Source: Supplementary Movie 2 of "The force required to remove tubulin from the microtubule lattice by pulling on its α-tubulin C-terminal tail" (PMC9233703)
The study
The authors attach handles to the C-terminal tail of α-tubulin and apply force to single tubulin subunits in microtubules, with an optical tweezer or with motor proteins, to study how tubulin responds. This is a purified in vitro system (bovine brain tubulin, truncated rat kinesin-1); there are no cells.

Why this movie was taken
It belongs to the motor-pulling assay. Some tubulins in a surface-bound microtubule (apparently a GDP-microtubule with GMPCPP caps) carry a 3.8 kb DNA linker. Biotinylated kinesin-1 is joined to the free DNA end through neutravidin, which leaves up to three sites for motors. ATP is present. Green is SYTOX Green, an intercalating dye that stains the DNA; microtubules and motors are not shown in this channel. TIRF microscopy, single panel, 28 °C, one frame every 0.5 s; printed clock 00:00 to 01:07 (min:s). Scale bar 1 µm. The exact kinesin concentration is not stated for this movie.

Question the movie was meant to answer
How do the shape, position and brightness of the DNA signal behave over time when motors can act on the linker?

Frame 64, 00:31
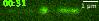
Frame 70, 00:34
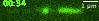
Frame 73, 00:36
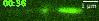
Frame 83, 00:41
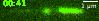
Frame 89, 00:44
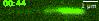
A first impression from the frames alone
SYTOX Green reports a delayed step in linker tension and loses it within one frame of release. In the frames, the linker reaches about 1.3 µm by 00:24 and stays dim for about 9 s. It then more than doubles in brightness between about 00:33 and 00:36 with little added length, and returns to slack-coil brightness within about one frame of release. Slow dye equilibration after the initial stretch should start at 00:24, so the delay favours a real second increase in pull. It is established that tension slows intercalator unbinding. That an extra motor joined, or a braking motor let go, is inference. If this holds, DNA dye intensity could serve as a built-in force readout for each tubulin pulled.

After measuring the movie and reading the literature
DNA tether brightens when pulled harder
One DNA tether pulled by motor proteins stays dim for about ten seconds, then at least doubles in brightness while growing slightly longer, and drops back to resting brightness within about one frame of breaking free; the authors chose this movie to show the brightness step.

The delayed brightening is real, and the authors already show it from this very movie. That it reports force is their inference too; no intensity-force calibration exists in the parts I read and none can be made here.

What is seen. One linker is drawn out by about 00:24, stays dim for about ten seconds, then brightens around 00:34: 460 ± 44 to 1043 ± 67 units mid-linker, midpoint frame 69.6, rise about 2.7 s. On release the surplus vanishes: 7,073 units in frame 92 against 7,396 ± 543 before stretching. Bright frames are clipped, so the ratio is a lower limit. Neighbour coil and empty strip do not brighten.

How often. The delayed step occurs in 1 of 4 fully filmed stretches. Brightening at long extension, and return to coil brightness within one or two frames, occur in 5 of 5 stretches across both movies. Linker 2 stays dim about 17 s and brightens only as it lengthens just before release.

Length. The motor end advances from 77.2 to 79.0 px at the step and to 81.9 px later. Simulated clipping of a fixed bar moves that edge by at most 0.5 px, though it inflates fitted length by up to 1.2 px. So about 0.1 µm at the step is real and more follows. This fits intercalation, which lengthens DNA, and speaks against DNA merely nearing the glass.

What went against me. At matched fitted length dim and bright frames still differ twofold (469, n=9; 1015, n=4), so I drop the claim of one brightness-length curve. The dim plateau drifts up slightly, and background rises a few counts. The TIRF-height control is missing.

Explanation. A later rise in pull, read out by tension-dependent SYTOX Green binding, about 80%. Dye kinetics are established; delayed onset argues against slow loading. Why pull rose is untested: an added motor is favoured, a released brake or obstacle remains open.

In print. Fig. 5f top is this movie's kymograph, captioned as stepwise fluorescence from stepwise force by more motors. Supplementary Fig. 5c plots a three-step trace with its final fall; a reviewer calls it force detected by dye fluorescence. Nearest independent work is PMC4557362 (tweezers, no motors). What remains new is only a few numbers, so the interest is low.

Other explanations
1. Slow dye loading after the first stretch, about 6%. For: weak drift in the plateau. Against: exponential fit fails; Movie 1 brightens in 1-3 s, 2 of 2, though under possibly different motor load.
2. DNA moving nearer the glass in TIRF, about 8%. For: height not measured, no control; at matched length brightness still differs twofold. Against: cannot advance the motor end with a fixed anchor; coil and dim linker have similar totals (7,400 vs about 9,000).
3. Lamp, focus or display change, about 1%. Against: neighbour coil and empty strip do not brighten. The few-count background rise is far too small.
4. Clipping creates the lengthening: partly true. Simulation gives 0.3-1.2 px of false length, but the measured motor edge moves 1.8 then 4.7 px against 0.1-0.5 px simulated. About 5% that it explains all.
5. Overlap with linker 2, under 2% for the step (it arrives after frame 83); it may inflate fits in frames 83-91.
6. Photocleavage at frame 91 rather than tubulin extraction: no DNA seen between the old anchor and the moving coil (21 a.u.); a short remnant under linker 2 cannot be excluded.

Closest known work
PMC9233703 (source, opened): nearest; same movie, effect and explanation. Left as new: only the measured step time, length gain and loss time.
PMC4557362 (Biebricher 2015, opened): tension-dependent intercalation including SYTOX Green, about 0.34 nm per mono-intercalator, mainly off-rate; fluorescence-length scaling not reliable for SYTOX Green there. Tweezers, no motors.
PMC13384492 (DNA tensiometer, passages opened): kinesin stretching a DNA tether on a microtubule, Qdot or Cy5 label, cites the source; no dye-as-force readout in the passages read.
PMC5736724 (Hyperstretching DNA, not opened, abstract start only): force-fluorescence of intercalated DNA.

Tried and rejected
Exponential dye loading from the stretch. Lamp or focus change (small background rise). Duplicated frames: none. Clipping as sole cause of lengthening: simulated, explains part only. A single brightness-length curve across linkers: withdrawn as a strong claim, since matched-length dim and bright frames differ twofold. Free-width fits were too noisy. Vertical width rises 2.04 to 2.19 to 2.47 px, as clipping would give. Motor number from worm-like-chain force: too sensitive to contour. A check stopped part-way on a coding error; the rest was rerun in a check. Searches for dye brightness as motor-force readout found nothing closer.

